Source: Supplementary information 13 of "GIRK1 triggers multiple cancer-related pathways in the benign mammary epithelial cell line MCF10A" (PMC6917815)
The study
The authors stably overexpress GIRK1 in two human mammary epithelial lines, benign MCF10A and malignant MCF7, and compare them with eGFP-expressing and wild-type controls in assays of cell behaviour.

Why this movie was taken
It appears to be one of six representative scratch wound movies (GIRK1, eGFP or wild type in each line). The file carries no label; list order would suggest wild-type MCF7, but the line and group are unsure and it could be MCF10A. A monolayer grown to about 90% confluence was scratched with a 200 µl pipette tip (gap about 1 mm), rinsed, and filmed in fresh medium. Stated timing is every 20 min for 24 h (MCF10A) or every 30 min for 36 h (MCF7). Single panel, no clock or scale bar. The yellow, red and green tints are not explained; they are probably overlays from the authors' ImageJ analysis macro, not fluorescent markers.

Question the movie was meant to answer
How do the cell sheets on either side of the scratch, and the gap between them, change over time, and at what rate?

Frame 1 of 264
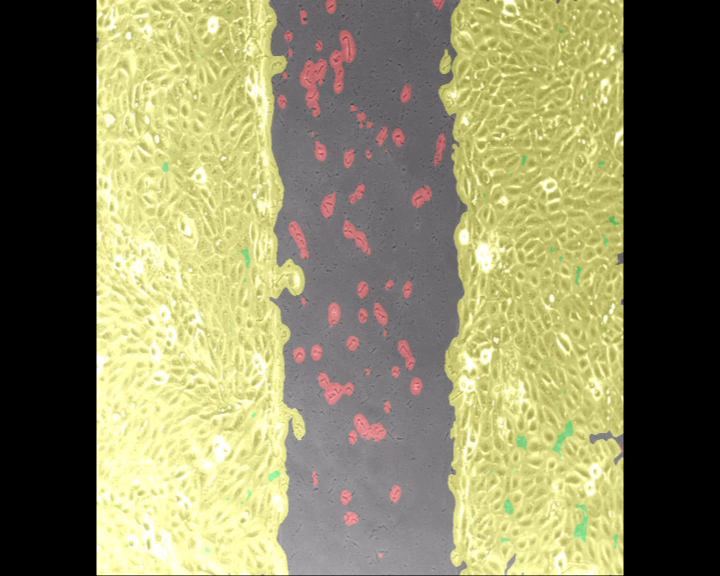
Two sheets of human mammary epithelial cells face each other across a strip of substrate just stripped bare by a pipette tip. Within each sheet the cells are packed as a polygonal cobblestone, the pattern expected of epithelial cells held together by cell-cell junctions. In other epithelia, losing neighbours on one side frees edge cells to polarise: Rac-driven actin pushes lamellipodia onto the open substrate, new integrin adhesions provide grip, and junctions transmit the pull to the rows behind. Proliferation can also add cells over a day or more. The experiment tests how fast this machinery closes the gap, for comparison with GIRK1-overexpressing cells.

The system is freshly wounded and has not visibly responded. Both margins are nearly straight, the gap is roughly a dozen cell widths across, and no broad lamellipodia or leader cells extend from them. One margin is lined by a thickened ridge, probably cells pushed up or folded by the tip, and a few cell clumps hang loosely from the edges. The tinted objects in the gap look like marks or remnants on the substrate rather than spread cells. Scattered bright, rounded cells may be dividing or dying, and small uncovered pockets fit a sheet just short of confluence.

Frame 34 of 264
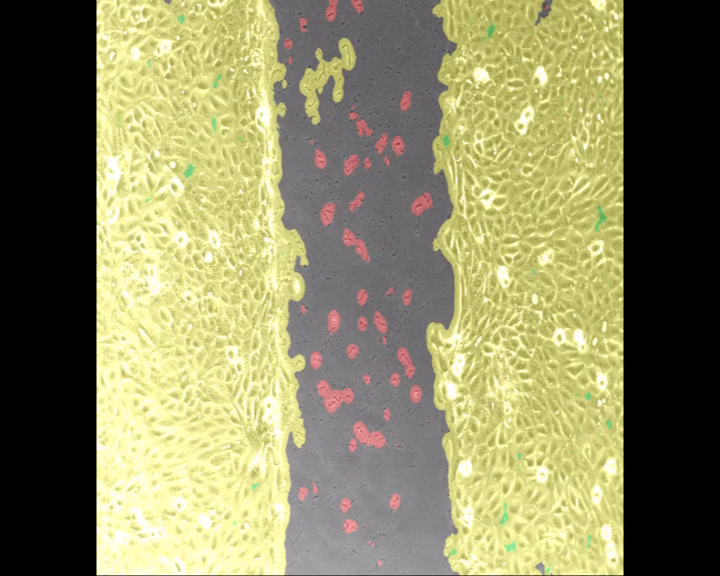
The wounded sheets have begun to move, but slowly and unevenly. The right-hand sheet leads: parts of its straight margin have become blunt lobes reaching about one cell width into the gap, and cells behind the largest lobe are elongated toward it. Adhesive traction at the lobe is probably pulling followers through intact junctions. Between lobes, the edge has hardly advanced and forms a smooth concave arc of cells stretched along it. In other epithelia such arcs carry a tensile actomyosin cable, a likely explanation here. The opposite margin, still ridged, puts out only small lobes, perhaps because damaged or folded cells must first spread. Overall the gap narrows by roughly a tenth.

The substrate marks have not migrated. One cluster merely changes tint, and one elongated mark is now merged with the ridged margin, slightly inflating apparent advance. Within the sheets, pockets close and reopen and different cells round up, fitting rearrangement and probably some division.

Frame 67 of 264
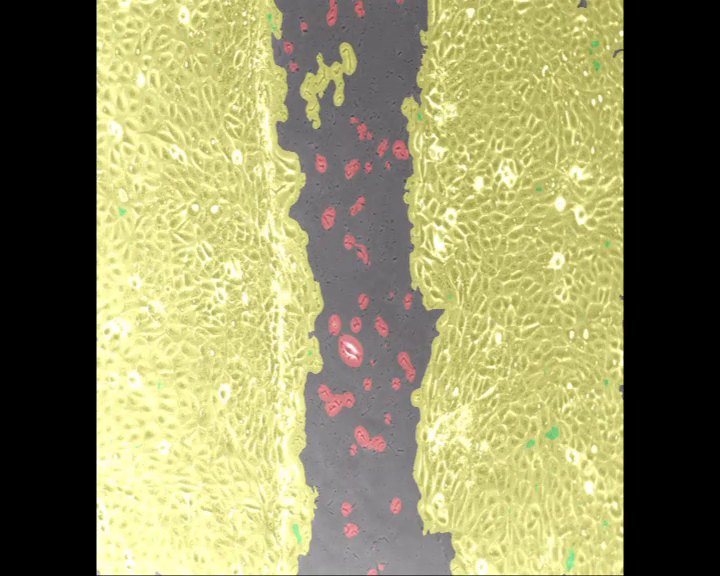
Closure has sped up: the gap loses roughly a quarter of its remaining width, against about a tenth before. Both sheets now advance mostly as cohesive blocks. On the right, single lobes give way to long margin segments moving together. The earlier concave arc advances less than the segment above it and becomes a sharp notch; the margin below the lowest segment hardly moves. If a tensile cable spans the arc, it is not closing the gap fastest; crawling segments probably are. On the left, flat cells now extend beyond the ridge, leaving it inside the sheet, so the damaged edge has probably recovered.

One cell appears just off the right-hand lobe, probably its detached tip cell, and crosses most of the gap alone, elongating and then compacting. Adhesion was therefore probably broken there, though the sheet otherwise stays intact. Its tint flips on the way, so tint does not separate cells from debris. The stationary marks nearest the right-hand margin are overrun.

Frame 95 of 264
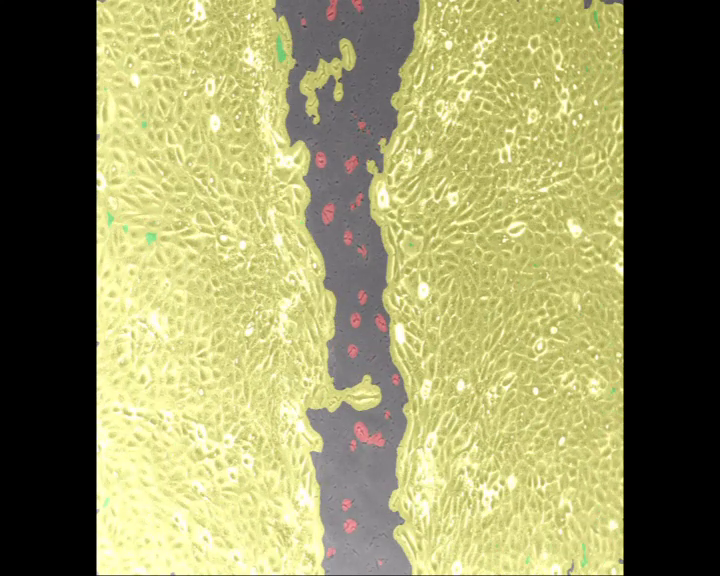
The gap keeps closing, losing about a third of its remaining width in a slightly shorter interval than before, and the right-hand sheet advances roughly twice as far as the left. Its sharp notch persists at first, then fills, and the lagging lower step also disappears, leaving a smoother margin. Lagging cells have therefore caught up. Tension along the edge or pull from neighbouring segments would both explain this, so a cable may help even out the front, although none is visible. Several rows back, many cells are elongated toward the opening, consistent with traction passed through junctions rather than crawling by edge cells alone.

The lone cell elongates, rounds up, then re-elongates. It appears to touch a left-hand lobe, then turns toward the right-hand sheet, so any contact was probably brief. The bridge now tying it to the left includes a stationary substrate mark, so it does not show a re-formed junction.

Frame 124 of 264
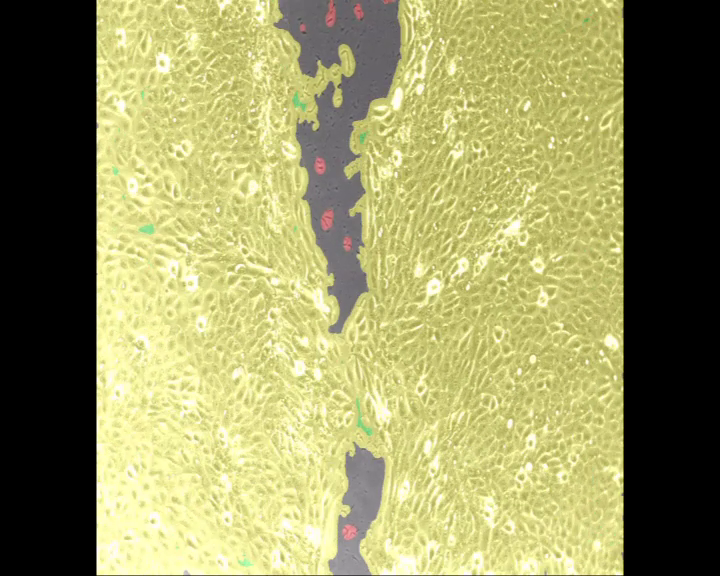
The two sheets meet. A lobe of the right-hand sheet reaches the left margin about two-thirds of the way through the interval, but that first thin link lies over a substrate mark the left sheet has overrun. Cells fill the ground around it two images later, so genuine cell-to-cell contact is secure only then. The contact holds and widens, splitting the gap in two. Persistence suggests that cells are forming new adhesions, probably E-cadherin junctions, whereas the lone cell's earlier contact was brief. Closure then spreads mainly along the gap from this bridge, as small pockets fill, although overrun marks exaggerate some steps.

The gap loses about half its remaining width, yet the absolute speed is close to that of the previous two intervals, so the sheets advance steadily after their initial lag. Long cells align toward the contact site from many rows back, so traction is probably still shared. The widest stretch lags.

The lone cell rounds up, detaches from the left-hand bridge and moves across to the right-hand sheet. Before the sheets meet, a rounded cell sits at the tip of a right-hand lobe in its place, and no free cell remains. It has therefore probably rejoined that sheet, which would make its separation temporary. Most finger-like projections higher on the right margin coincide with overrun marks, so they are not leader cells.

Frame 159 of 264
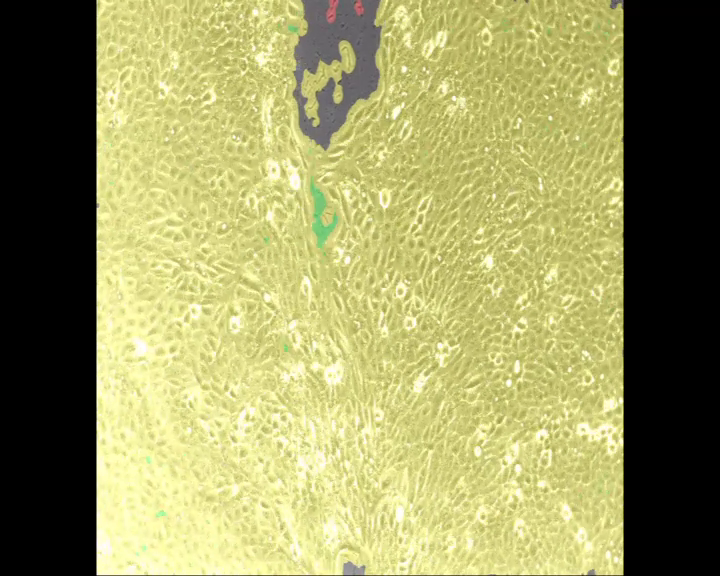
The sheets now join by two routes: slow extension of the existing seam, and new meeting sites that close off pockets. In the upper gap, the fork at the first bridge creeps forward by some two to three cell widths over the first 60% of the interval and five to six in all. Meanwhile the right-hand sheet reaches the slower left margin well above it, leaving a pocket of bare substrate around one stationary mark. That pocket is still open, merely tinted differently, so the gap's sudden shortening overstates closure. The first apparent link there is two overrun marks, with cells filling in behind them. The link parts once more as a narrow slit along the left margin before it seals, so the new contact is at first either weak or incomplete. The lower gap shortens from the bridge, then pinches, again partly at a mark, and loses its upper half, leaving only a remnant.

Uncovered area falls by roughly 60%. The older, wider join around the first bridge does not reopen, which supports stable adhesion there, and its cells lie long and narrow along the seam without obvious overlap. Contact inhibition of locomotion, known in other epithelia, probably halts their forward crawling, while cells beside the remaining gap still point toward it.

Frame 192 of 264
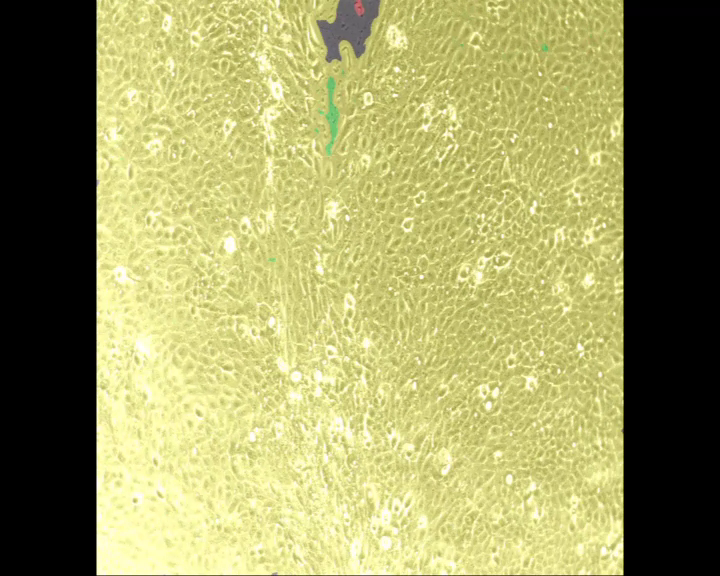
The sheets finish sealing everywhere except the top of the gap, and uncovered area falls by about two-thirds again. The earlier pocket first shortens and rounds, with its mark enclosed by the right-hand sheet, then closes. A purse-string or cells crawling inward could each do this, and no cable is visible. The remnant at the far end disappears early.

Higher up, the fork's tip hardly advances. Instead the two margins converge sideways, narrowing the bare area there to a slit, so crawling from both flanks fits better than zippering from the seam. That slit looks isolated, but overrun marks form much of the apparent bridge. The left sheet, long the slower one, now contributes about as much as the right, though the marks flatter its advance.

Behind the seam, many right-hand cells regain a compact cobblestone, while those along it mostly stay narrow. Directional pull has probably eased where no free edge remains; crowding could also contribute.

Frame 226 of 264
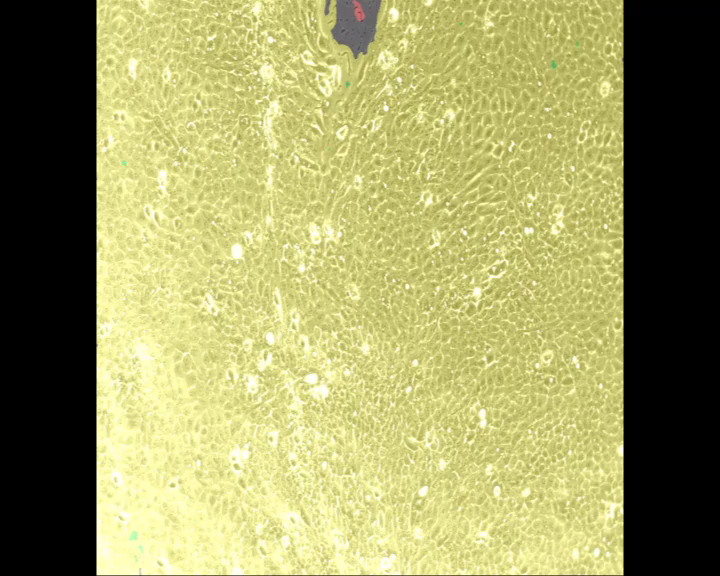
Closure slows where bare substrate remains. The isolated slit breaks into small pockets and almost vanishes, fitting cells crossing from both flanks at several points. One pocket then widens for a while before sealing; either cells briefly drew back or thin, flat cells were read as bare. Fresh contacts may therefore take time to become secure. Thick, bright cells gather beside this site, perhaps rounded up or crowded, a possible cause.

The top opening loses only about a fifth of its area, mostly as its lower left corner fills around a substrate mark and the fork becomes a single tip. Its right-hand margin barely advances, so the sheet that led early has locally stalled. Crowding or weaker forward traction could explain this; the frames cannot separate them.

Along the older seam, many long, narrow cells have now become compact cobblestone, extending the relaxation noted earlier. Some right-hand cells instead stretch obliquely toward the seam rather than the opening, probably from leftover strain or continuing sheet flow.

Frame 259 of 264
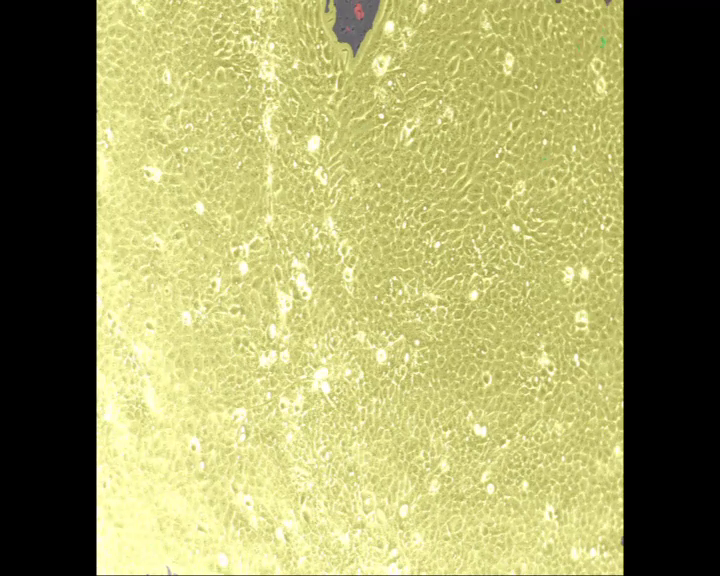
Closure has almost stalled at the one remaining opening, while the joined sheet keeps remodelling. The opening loses about 15% of its area. Most of this comes from the right-hand margin, whose shallow step just above the fork fills by about half a cell width; the left flank and the tip stay put, and area hardly falls in the last third of the interval. The right margin is now smooth, with long cells lying parallel to the edge instead of pointing into the gap. Weak forward crawling, tension along the edge or crowding behind it could each explain this; no actomyosin cable can be resolved.

Below the fork, the fresh seam stays sealed. Most of its thick, bright cells disappear as distinct shapes, leaving lower-relief sheet, so they probably flattened, divided or were lost. The earlier pocket widening therefore looks like a brief local disturbance. Nearby right-hand cells remain obliquely stretched in patches, while others become compact, so strain probably relaxes unevenly.

Different cells round up throughout the sheet, some appearing as close pairs. Division probably continues, but it is not producing visible advance at the free edge.

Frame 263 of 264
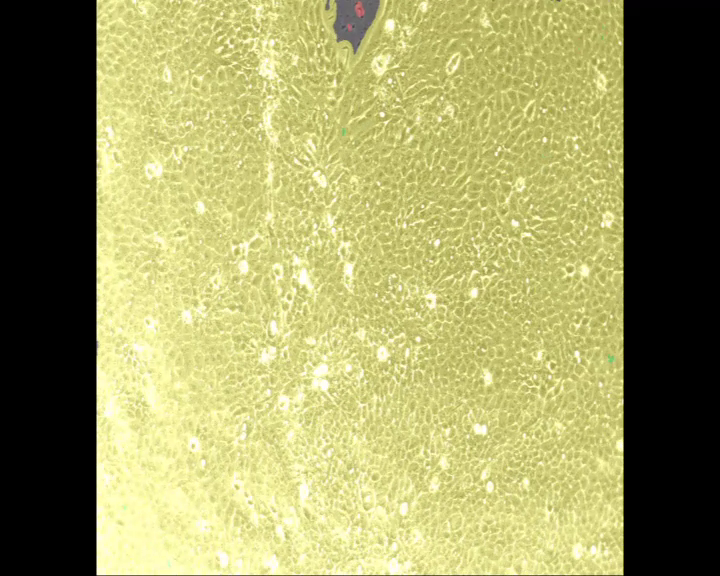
The wound ends the movie almost but not completely closed, and this single imaging step (20 or 30 min, depending on the line) adds no clear migration. At the last opening both margins and the tip stay in place, and its area changes by only about 2%. The small rounded lobe on the lower left margin lies over a substrate mark the sheet has overrun, so it does not show fresh crawling. The small tinted spot that appears on the seam lies within continuous cells, so it is not convincing evidence of reopening.

Inside the sheet, individual cells change faster than the edge does. A bright, rounded cell beside the seam disappears, and narrow cells in its place now fan toward a bright neighbour just below. Daughters respreading after division could explain this, as could surrounding cells closing in after a cell was lost; no division or extrusion is resolved. Elsewhere, other rounded cells vanish or appear, while most of the cobblestone keeps its arrangement. Cell turnover and shape change therefore probably continue after collective advance has nearly stopped.

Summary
Removing part of an epithelial monolayer gives its edge cells open substrate, and this movie shows coordinated advance from both sides. Rac-driven crawling and junction-transmitted traction are known in other epithelia and fit the lobes and elongated follower cells here, but no molecules are labelled. If the movie spans the full assay, each hour range below runs from 24 h (MCF10A) to 36 h (MCF7).

Closure begins slowly, losing about a tenth of the gap by frame 34 (3–5 h). Both sheets then advance steadily, the right about twice as far, its lagging notch catching up by frame 95 (9–13 h). They meet between frames 113 and 120 (10–16 h), and new contacts isolate pockets, the last of which seals near frame 217 (20–30 h). The older join persists, suggesting stable adhesion, though two fresh contact sites appear to reopen briefly. Closure then nearly stalls at the top opening until the end. Cells along the seam are strongly aligned around frame 159 and lose most of that alignment by 226, probably as directional pull eases. Cells keep rounding up, so some division is likely.

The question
The movie shows the sequence clearly but answers the rate only partly. Approximate open area, relative to frame 1, is 90% at frame 34, two-thirds at 67, 45% at 95, a little over 20% at 124, 9% at 159, 3% at 192 and 1.5% at the end. The steady phase (frames 34–124) removes about 8% of the initial gap per hour on the 24 h schedule, or 5% on the 36 h schedule. Closure is therefore slow, then steady, then stalled, and never complete.

The file holds about 73 distinct images, each repeated, which fits either schedule, so the line stays uncertain. Supplementary information 11 shows the same recording, so list order cannot assign the group and the two files are not independent replicates. Marks tinted as cells (from frame 34) and enclosed bare pockets (frame 159) bias automated areas. Physical speed is unsafe: a 1 mm gap about a dozen cells wide would imply implausibly large cells of about 80 µm. One unlabelled movie cannot show any effect of GIRK1.

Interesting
First, a bright line remains near the original left margin in frames 67, 226 and 263, while cells occupy the ground beyond it. It may be substrate-bound residue that cells cross, or a slow-moving ridge with spreading concentrated ahead. The line's persistence is fairly certain; its nature is not. Tracking nuclei across it and staining matrix and actin would distinguish these.

Second, the last opening stalls beside a smooth edge, while cells elsewhere look smaller and more crowded than in frame 1; a rough count finds at least a fifth more per area in the right sheet. Crowding may suppress crawling, or edge tension may oppose it. Confidence is good for the stall, low for the cause. Labelled nuclei, blocked division, live actomyosin imaging and laser cuts at the edge would test this.

Third, one cell stretches out from a right-hand lobe, comes free by frame 45, crosses the gap and probably rejoins the same sheet near frame 106. Local junction loss may therefore permit a temporary escape from a cohesive sheet. Its separation is clear and its origin well supported, but it is one event. E-cadherin imaging and counting escapes across replicates and lines would help.

